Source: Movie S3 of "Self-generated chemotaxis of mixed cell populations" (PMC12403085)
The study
The authors combine a mathematical model with experiments on mouse immune cells (dendritic cells and activated T cells) to ask how different cell types migrate together when guided by the chemoattractant CCL19. Earlier work by the group indicated that dendritic cells both sense and deplete CCL19, while T cells sense it without significantly altering it.

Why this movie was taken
It is a comparison condition with T cells only, no dendritic cells. Activated T cells from spleens of mTmG reporter mice (shown red, labelled "T cells") are in a straight microfabricated PDMS channel 4.5 µm high. In the uniform-CCL19 assay, the device is first equilibrated with CCL19 medium for 2 to 3 h, then cells are added to the reservoir at one end; the frames do not label which end. Single panel, wide-field fluorescence, 10× objective, one image every 30 s according to the methods; printed clock in h:min:s, reaching 02:30:00. Scale bar 50 µm. The movie opens with a title card.

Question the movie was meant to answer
How do T cells on their own move and distribute along the channel over time in uniform CCL19?

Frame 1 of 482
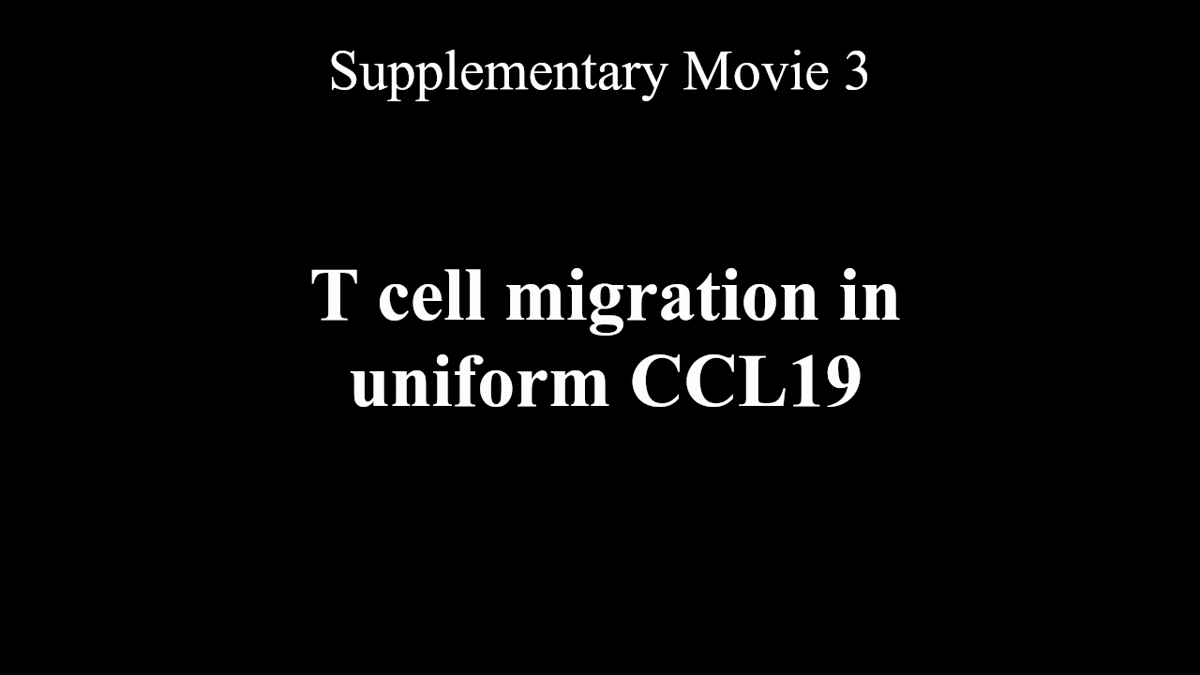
The system is a population of activated mouse T cells crawling through a confined space filled with CCL19. T cells sense CCL19 through the receptor CCR7, a Gi-coupled receptor that is known to polarise the actin cortex into a protrusive front and a contractile, myosin-rich rear. In a channel only 4.5 µm high, the cells are squeezed between floor and ceiling, and in other work confined leukocytes push forward by actin flow and friction with little need for strong adhesion. The membrane-targeted tdTomato of mTmG cells marks each whole cell, so it reports position and shape but not CCR7 signalling.

Direction requires a difference in CCL19 across the cell. Dendritic cells can make one by depleting the chemokine around themselves. T cells, by earlier evidence, barely alter it, so in uniform CCL19 they should be stimulated to move but given little directional cue. The expectation is therefore random, diffusion-like spreading from the loaded end rather than a compact travelling front, although entry from one side alone can produce net inward flux.

This frame is only the title card, naming T cells and uniform CCL19. It shows no cells, so their starting distribution and motility are still unknown.

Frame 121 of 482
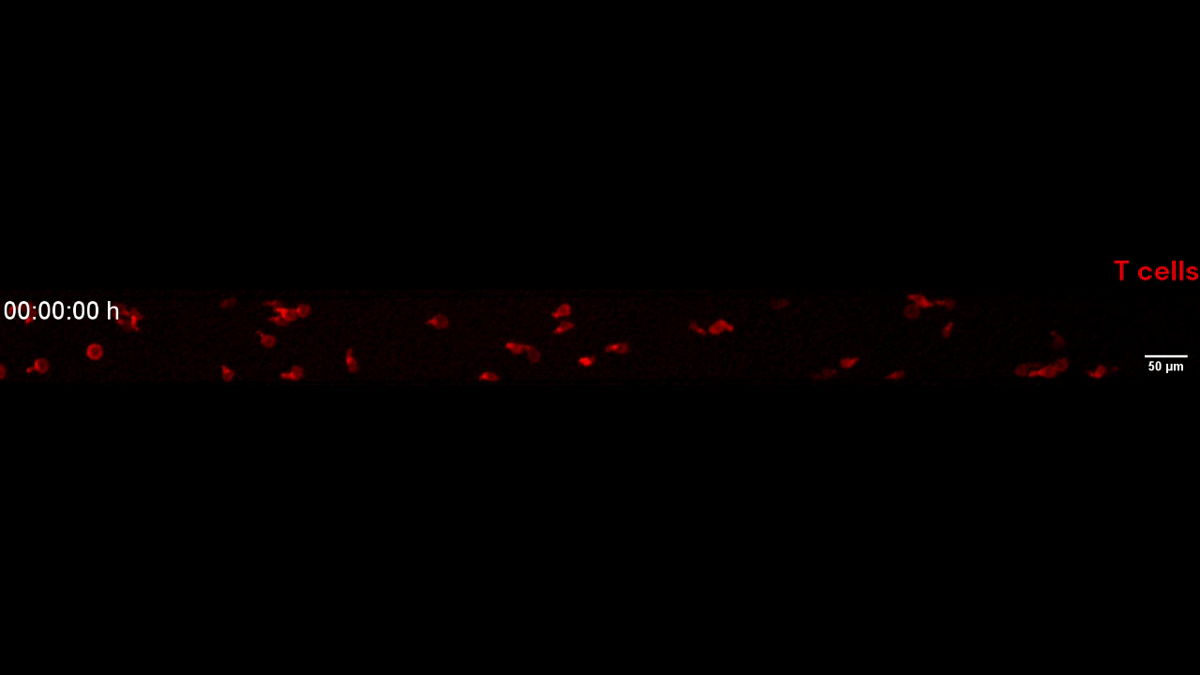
The activated T cells are already dispersed along the channel when the clock starts at 00:00:00. Roughly thirty to forty cells are scattered singly or in small clusters along more than a millimetre, with no compact front or empty zone ahead of one. Entry therefore happened before this movie's zero, so the early influx I anticipated from the loaded end is not captured here.

Most cells are polarised, with a broad, dim body and a narrower, brighter end. The bright end is probably the uropod, where membrane folds and thicker cytoplasm concentrate membrane tdTomato, while the flattened front looks faint. An occasional round cell with a ring-like outline is probably unpolarised. CCR7 stimulation, confinement or prior activation could each sustain this polarity.

In the middle of the channel, several cells point their bright ends the same way. This may be a leftover of one-sided entry, or a weak directional cue. A single time point cannot show motion.

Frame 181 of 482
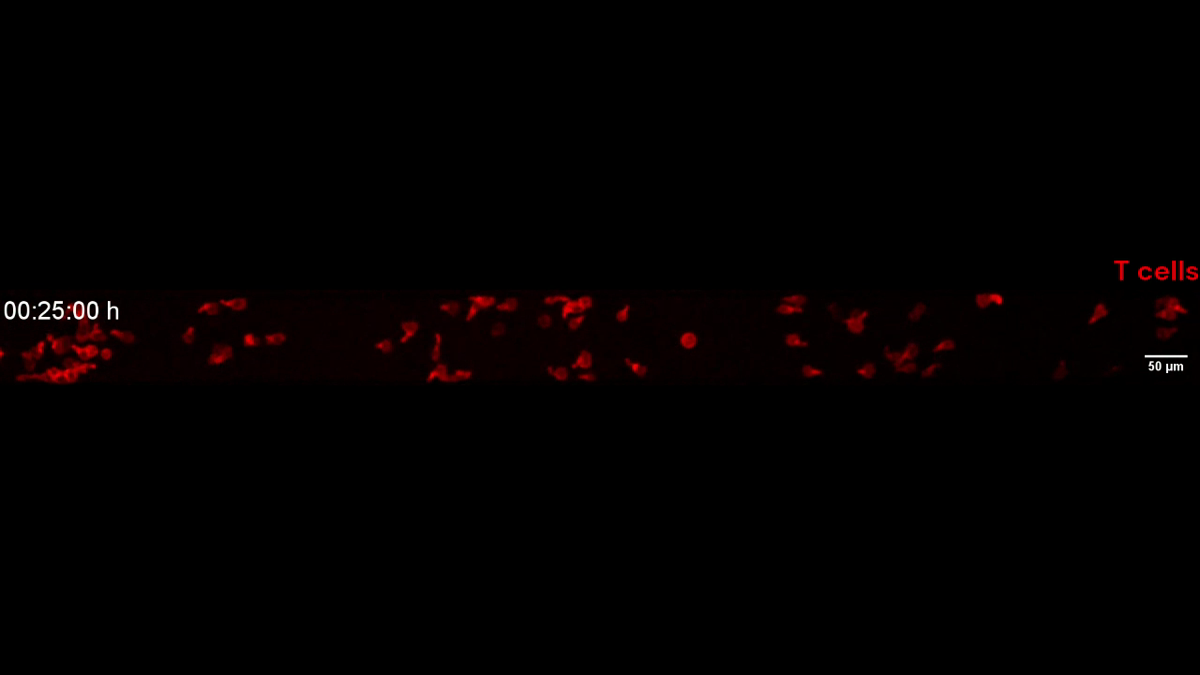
The T cell population is growing denser, roughly from the thirties to sixty or so cells, mainly by migration with a small contribution from division. Near the entry end, most tracked cells crawl inward at about 20–25 µm/min, and by 25 min a dense group has gathered there, far too quickly for proliferation. I was wrong to treat influx as over. In the far third of the view, cells heading inward and cells heading back toward the entry are about equally common; one returns some 300 µm with its tail trailing behind it. The bias thus fades with distance from the supply, as persistent crawlers without a channel-wide cue would show, and opposite headings in one stretch argue against bulk flow.

The ring-like cell I called unpolarised was in mitosis: it stays in place, elongates slightly at 12:30, is pinched in two by 16:30 and has become two small daughters by 21:00. A dim round cell in the far half also divides, between 7:30 and 10:00. In mid-channel a crawler shortens from about 4:00, is round by 7:00 and stops, so it may have entered mitosis, but it has not divided.

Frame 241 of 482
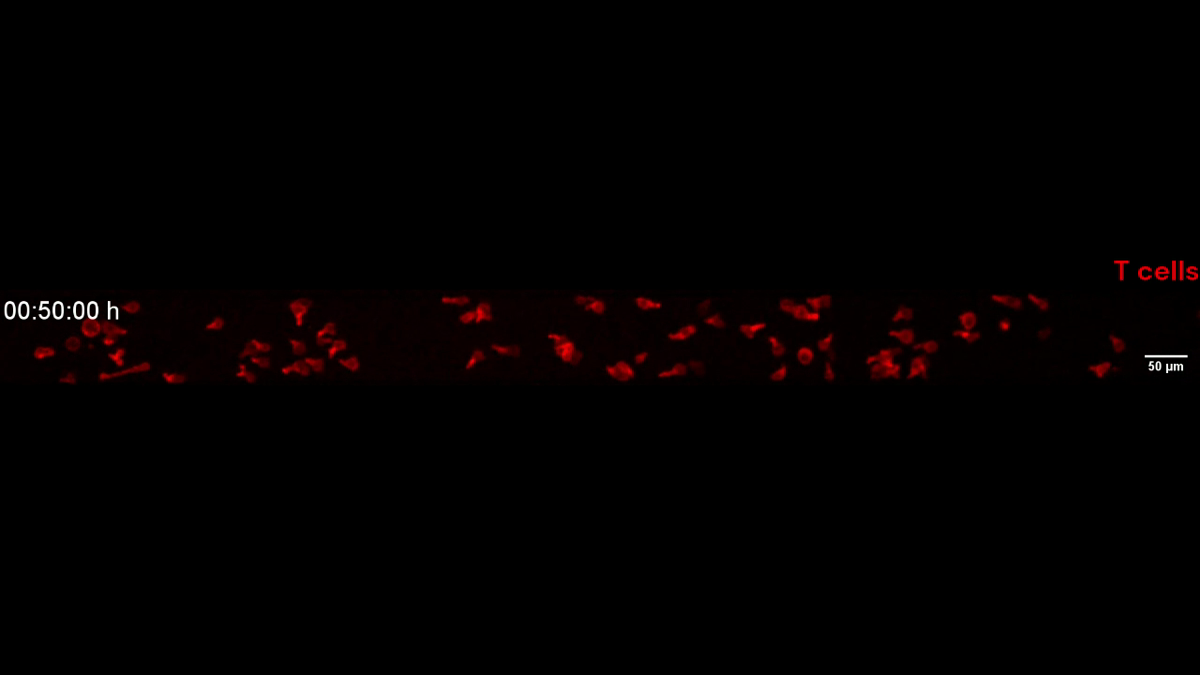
The T cell crowd near the entry end disperses instead of advancing as a compact group. From 25:00 to 37:30 it loosens from a patch about 150 µm long to one roughly 400 µm long, while another dense patch builds farther along, where the inward stream meets cells crawling back. The nearly empty gap between them at 37:30 is being repopulated by 41:30, and by 50:00 the cells are scattered more evenly, though the far end stays sparse. The total remains near sixty, so there is no net influx like the earlier one.

Headings depend on place: near the entry, inward runs outnumber returns by about five to one, whereas in the far third they are equally frequent. This weakens my suggestion of a shared cue and fits motile cells spreading from a one-sided supply. Human T cells likewise respond to CCL19 mostly with faster, exploratory crawling (PMC8033042). Clusters form and break up between views about 4 min apart, suggesting transient contacts rather than lasting adhesion.

Two round cells near the entry stay put from 33:30 to 50:00, probably mitotic or unpolarised, and two crawlers in the far half have rounded up by 50:00. The mid-channel round cell shifts toward a wall after 34:00 and is lost among neighbours, so its division remains unconfirmed.

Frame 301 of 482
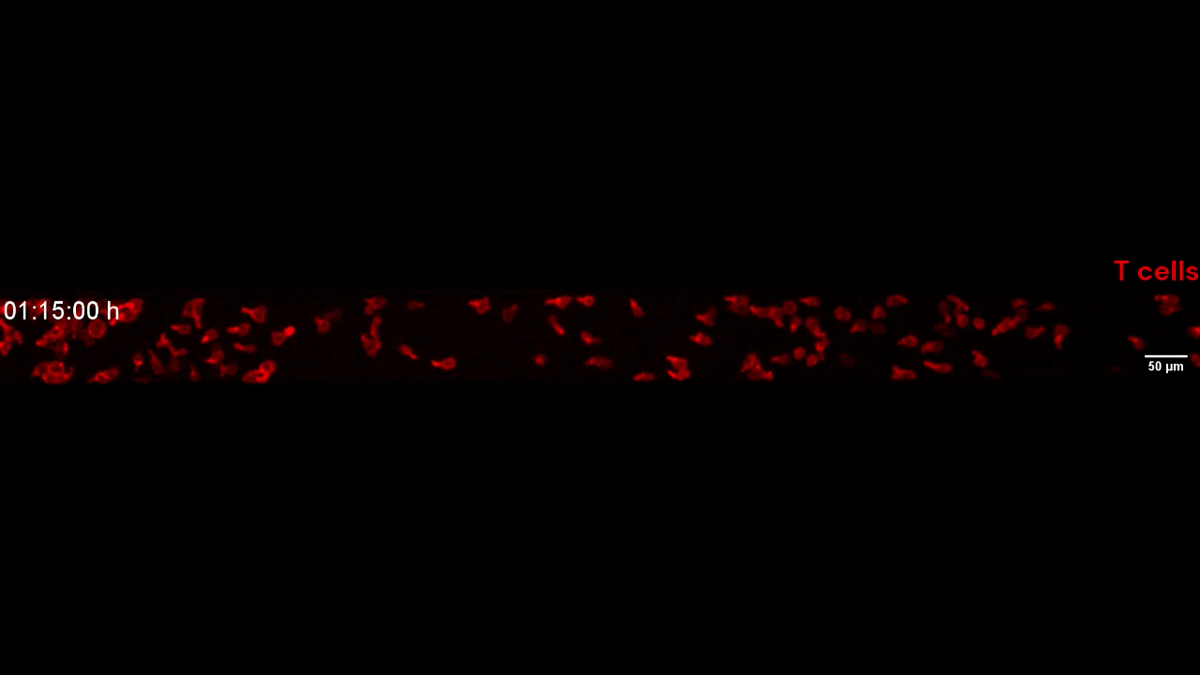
A second influx builds up the T cell population, from about sixty cells to roughly ninety by 1:15:00. By 58:30 the stretch near the previously crowded end has largely emptied, while new cells gather at that end. Their leading edge then advances roughly 150 µm by 1:06:30, with a sparse gap ahead of it that also shifts down the channel before blurring. Entry is therefore probably pulsed, with persistently crawling cells carrying each pulse inward.

The shift is directional but not shared by every cell: one polarised cell runs about 250 µm back toward the entry between 52:00 and 1:01:00, at about 27 µm/min, as fast as the inward crawlers. Crowding behind the entrants and one-sided supply could produce the net drift without a CCL19 gradient; weak guidance cannot be excluded.

Two round cells in the far half, both rounded since about 50:00, cleave between 1:09:30 and 1:11:30 and leave paired daughters that stay in place. About 20 min from rounding to cleavage is compatible with mitosis; in other cells, a roof below 5 µm can prolong it by hampering spindle assembly (PMC7423972). The larger round cell near the entry, present since about 26:00, is still undivided at 1:15:00, so it may be arrested or non-motile.

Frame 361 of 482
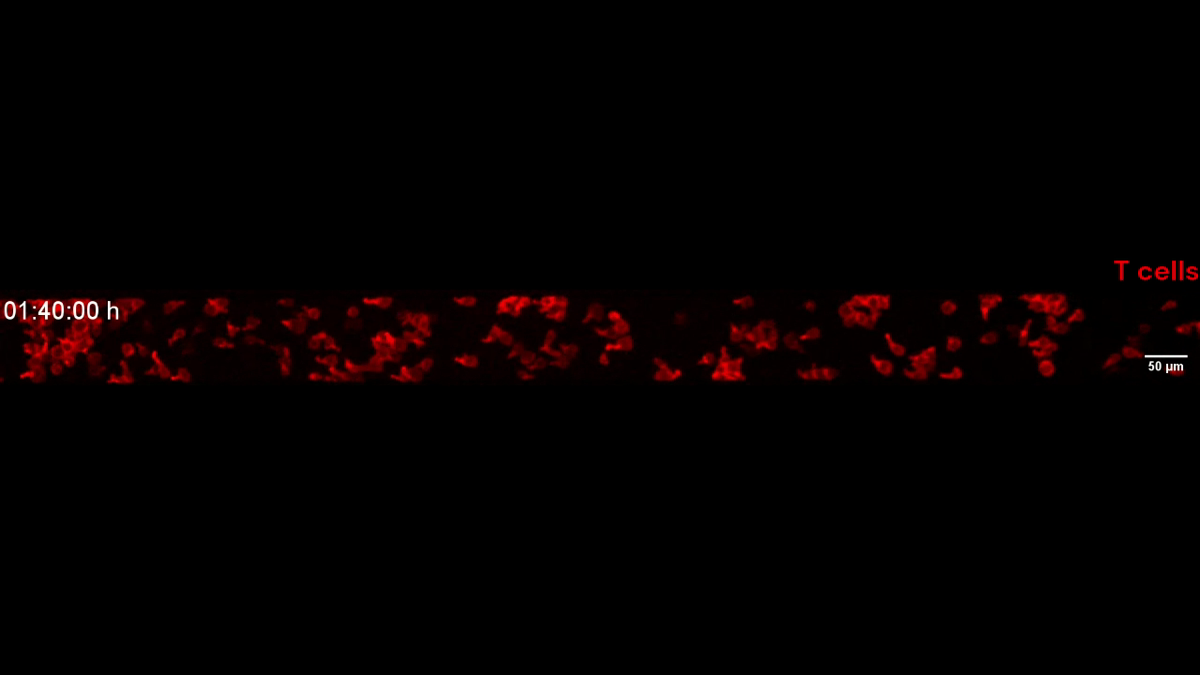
The T cell population keeps filling the channel from the loaded end, rising from about ninety cells to probably well over a hundred, although overlap in clumps limits counting. The cells still move inward in uneven pulses. A sparse zone shifts roughly 200 µm toward the far end between 1:19:00 and 1:27:30, then fills by 1:31:30. That is about 20–25 µm/min, matching single tracked cells.

Near the entry side, many polarised cells carry their bright, probable uropod toward that end and their broad body inward. The inward bias now reaches the far third, where inward runs outnumber returns several-fold. One-sided supply, persistence and crowding could explain it; weak chemokine guidance remains possible, but without CCL19 measurements it is untested.

By 1:40:00 cells sit in clumps separated by thin areas. A tight clump against the wall at 1:31:30 has loosened or moved by 1:36:00, so short-lived contacts and traffic jams are likelier than lasting adhesion.

The long-lived round cell near the entry was not permanently arrested: it divides at about 1:16:30, some 50 min after it appeared. A round cell in the far half divides near 1:30:00. One pair born there near 1:11:00 stays rounded until about 1:26:00, then loses its rounded form and is gone by 1:31:00, probably resuming crawling.

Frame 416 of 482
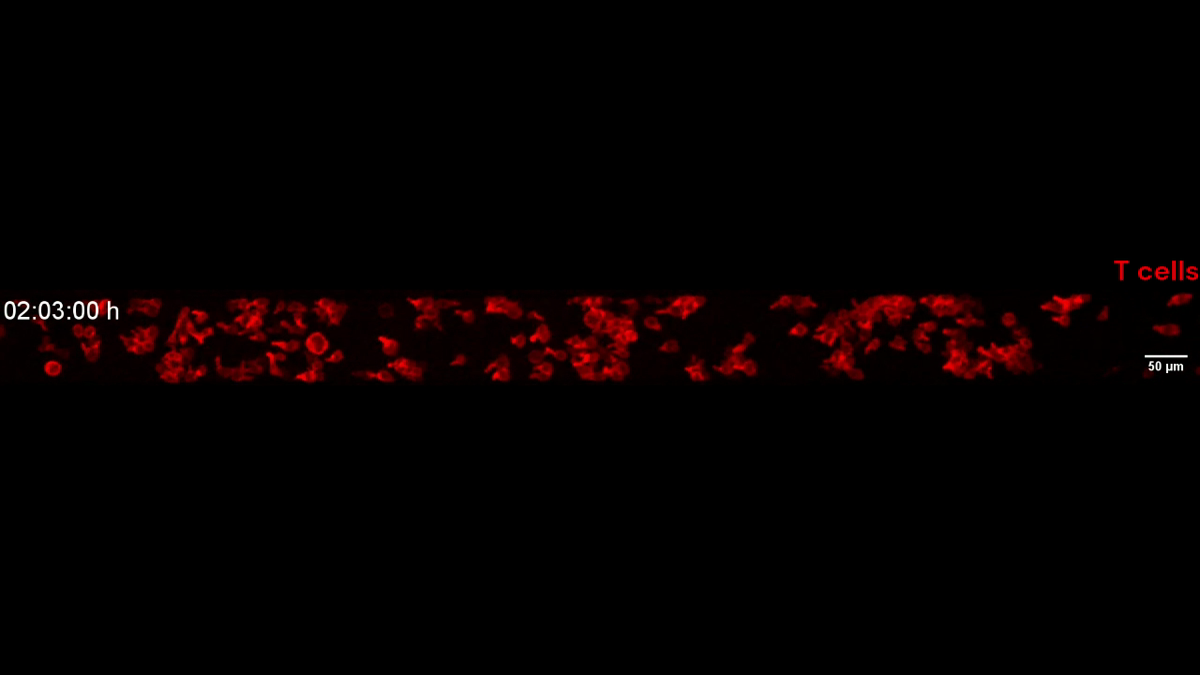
The T cell population now streams inward as moving bands of high density. One dense band, about 100 µm long, advances roughly 400 µm toward the far end between 1:47:30 and 2:03:00, and the sparse zone ahead of it travels alongside. Both move at about 25 µm/min, matching the earlier pulse. Clumps change outline as the bands travel, so my "traffic jams" is too static: cells probably rearrange within a drifting group. A few polarised cells still run back toward the entry through the oncoming stream, so the bias is strong but not uniform. Persistent polarity and one-sided supply could sustain it; weak guidance remains untested.

By 2:03:00 the entry end has thinned while the far half is crowded, suggesting a lull in entry rather than cell loss.

Near the entry, a round cell in place since about 1:30:00 cleaves at 1:59–2:00 and leaves two small adjoining daughters. A second round cell there, stationary since about 1:52:00, may be mitotic. Farther in, an unusually large, two-lobed cell crawls inward from about 1:54:00, slows among its neighbours and has rounded up in place by 2:02:30. It could be one polyploid or binucleate cell, or two cells closely joined.

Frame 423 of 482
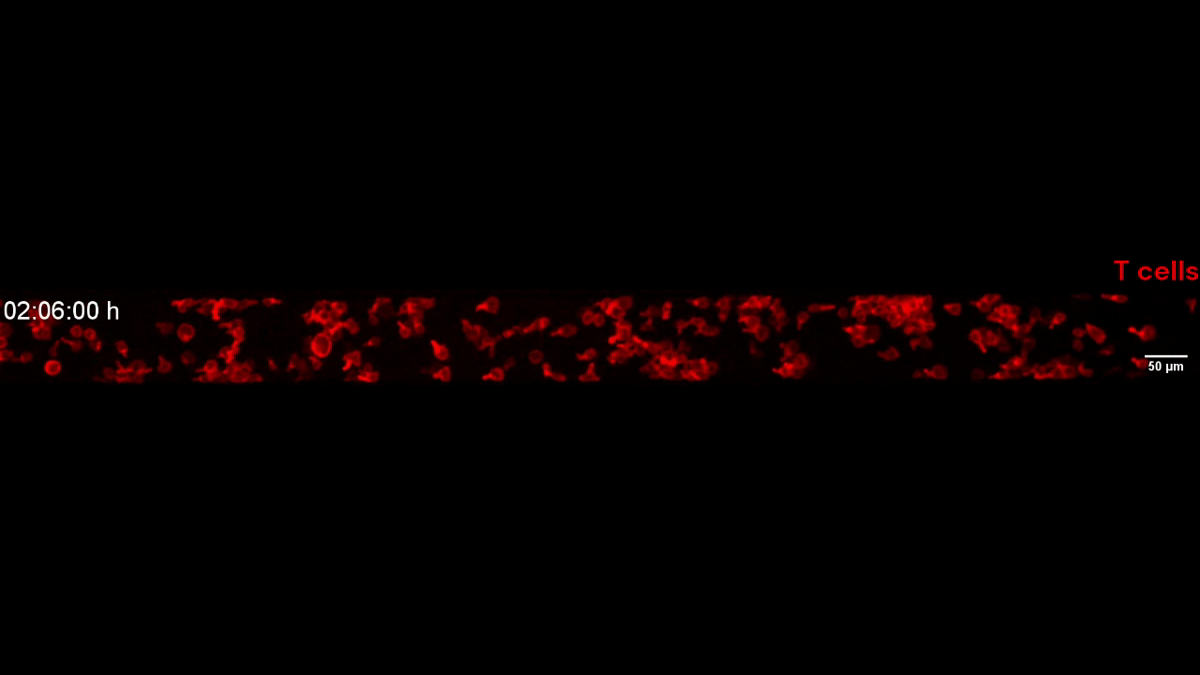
The T cell population keeps streaming toward the far end, but its dense bands shear and loosen as they go. The leading edge of the mid-channel cluster advances roughly 90 µm in 3 min, close to 30 µm/min and slightly faster than earlier bands. The cluster opens around a gap by 2:04:00, then spreads into an irregular chain along one wall. In the band nearer the far end, the foremost group moves ahead while a clump against the opposite wall lags, leaving a gap between them. Cells that advance at different speeds while rearranging fit individual crawling with transient crowding better than a cohesive, adhesive group. Shared guidance remains possible.

Within the moving cluster, a round cell holds its position from 2:03:00 to 2:04:00. By 2:05:00 two smaller, adjoining round cells occupy its place and stay there, so it probably divided while neighbours crawled past. A larger round cell nearer the entry also stays put, undivided. The small pair noted near the entry remains rounded, so those probable daughters have not visibly resumed migration.

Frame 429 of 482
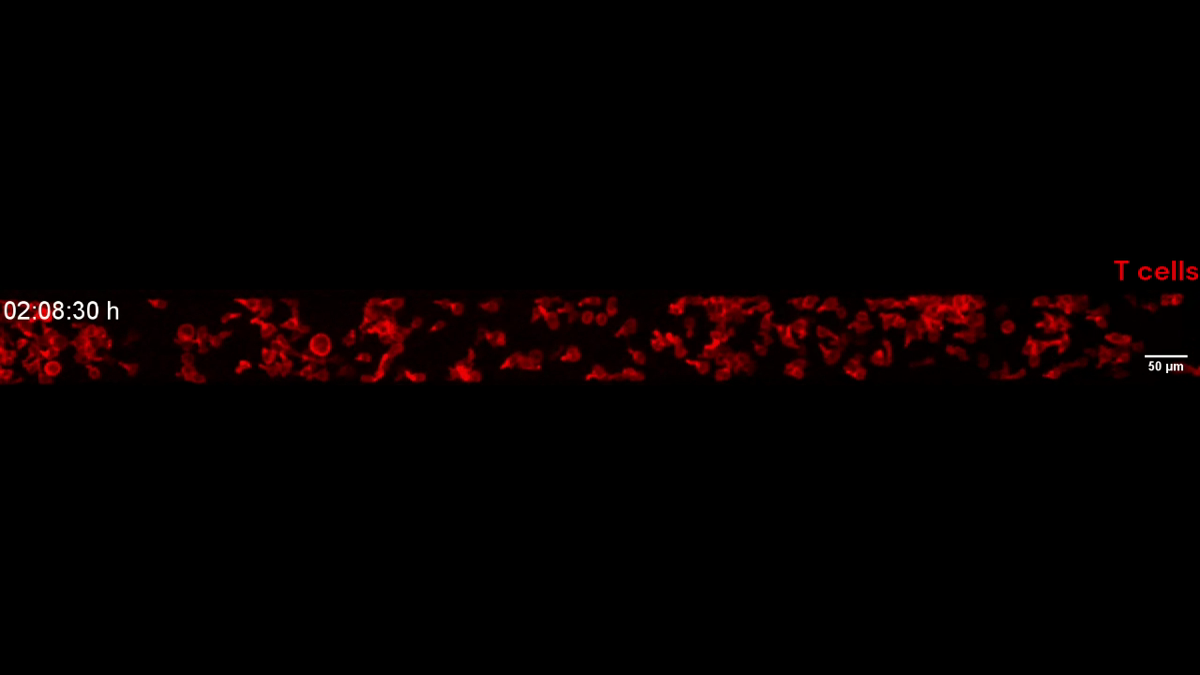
The T cell supply has resumed: a new dense group enters from the loaded end after about 2:06:30 and reaches roughly 120 µm into the view by 2:08:30. This supports my reading that the thinning at 2:03:00 was a lull in entry, not cell loss. Ahead of the entrants, a sparse zone separates them from earlier bands that continue inward at about 20–30 µm/min.

One band breaks from a column spanning the channel into loose groups, whose leading cells close in on the large round cell. The cluster beside that cell moves about 60 µm ahead and opens a temporary gap, while the round cell stays put. It measures about 23 µm across, against 16–17 µm for other round cells, so under the fixed ceiling it probably holds about twice their volume. Having crawled in before rounding, it is not inherently non-motile; it may be a polyploid or binucleate blast, possibly in a prolonged mitosis.

Moving cells appear to divert around it and regroup, as expected for individual crawlers with persistent polarity. Repeated entry pulses may help maintain the inward bias, but do not exclude weak CCL19 guidance.

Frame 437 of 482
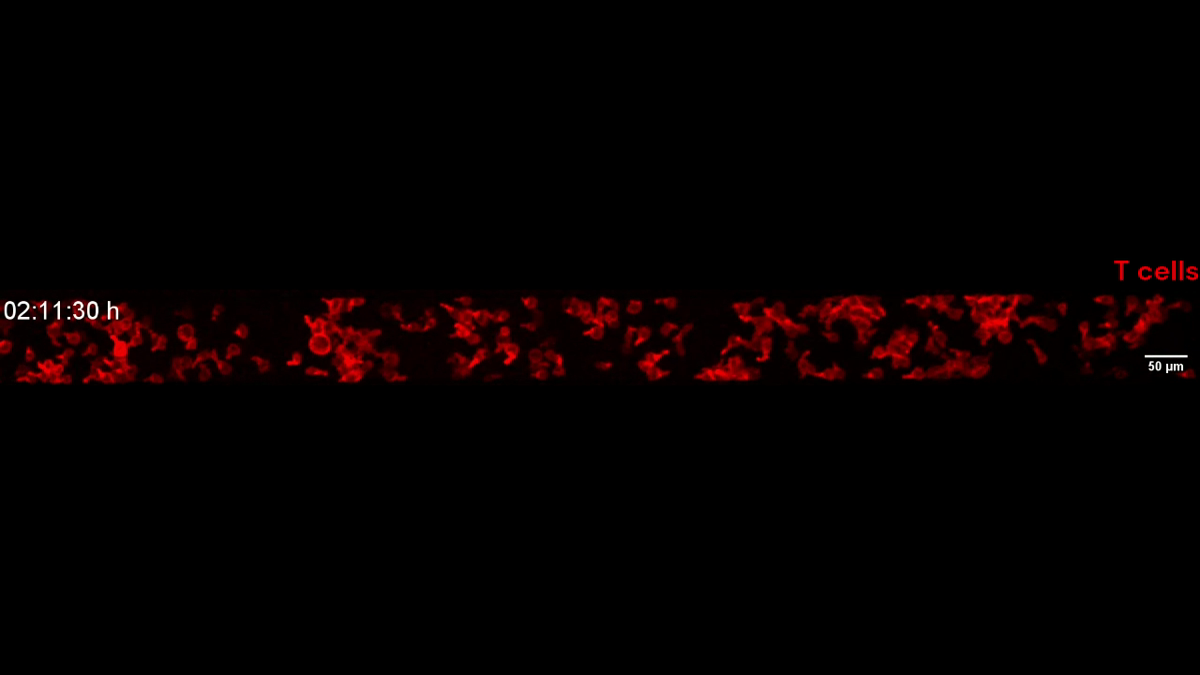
The T cells flow around the stationary large round cell and regroup beyond it, much as a crowd passes an obstacle. By 2:10:00 the arriving cells lie in one group along each wall, with the round cell between them. By 2:11:30 the groups have joined just past it into a loose column across the channel. The band that was ahead has meanwhile broken up and moved about 100 µm inward, roughly 30–40 µm/min, slightly faster than earlier estimates. Bands therefore seem to re-form from changing neighbours, favouring transient crowding over cohesion.

Many crawlers trail a narrow, bright end toward the entry side, consistent with contractile uropods and persistent polarity. A faint round cell uncovered behind the departing band also stays put, as does another nearer the entry, again arguing against bulk flow. The large round cell remains undivided, but other cells here stayed round for 20 min or longer before cleaving, so mitosis is still possible. Close to the entry, the bright round cell beside one wall elongates at about 2:09:00 as newcomers engulf it and is probably cleaving. The newest entrants spread inward, leaving a sparse gap before the column. Shared guidance remains untested.

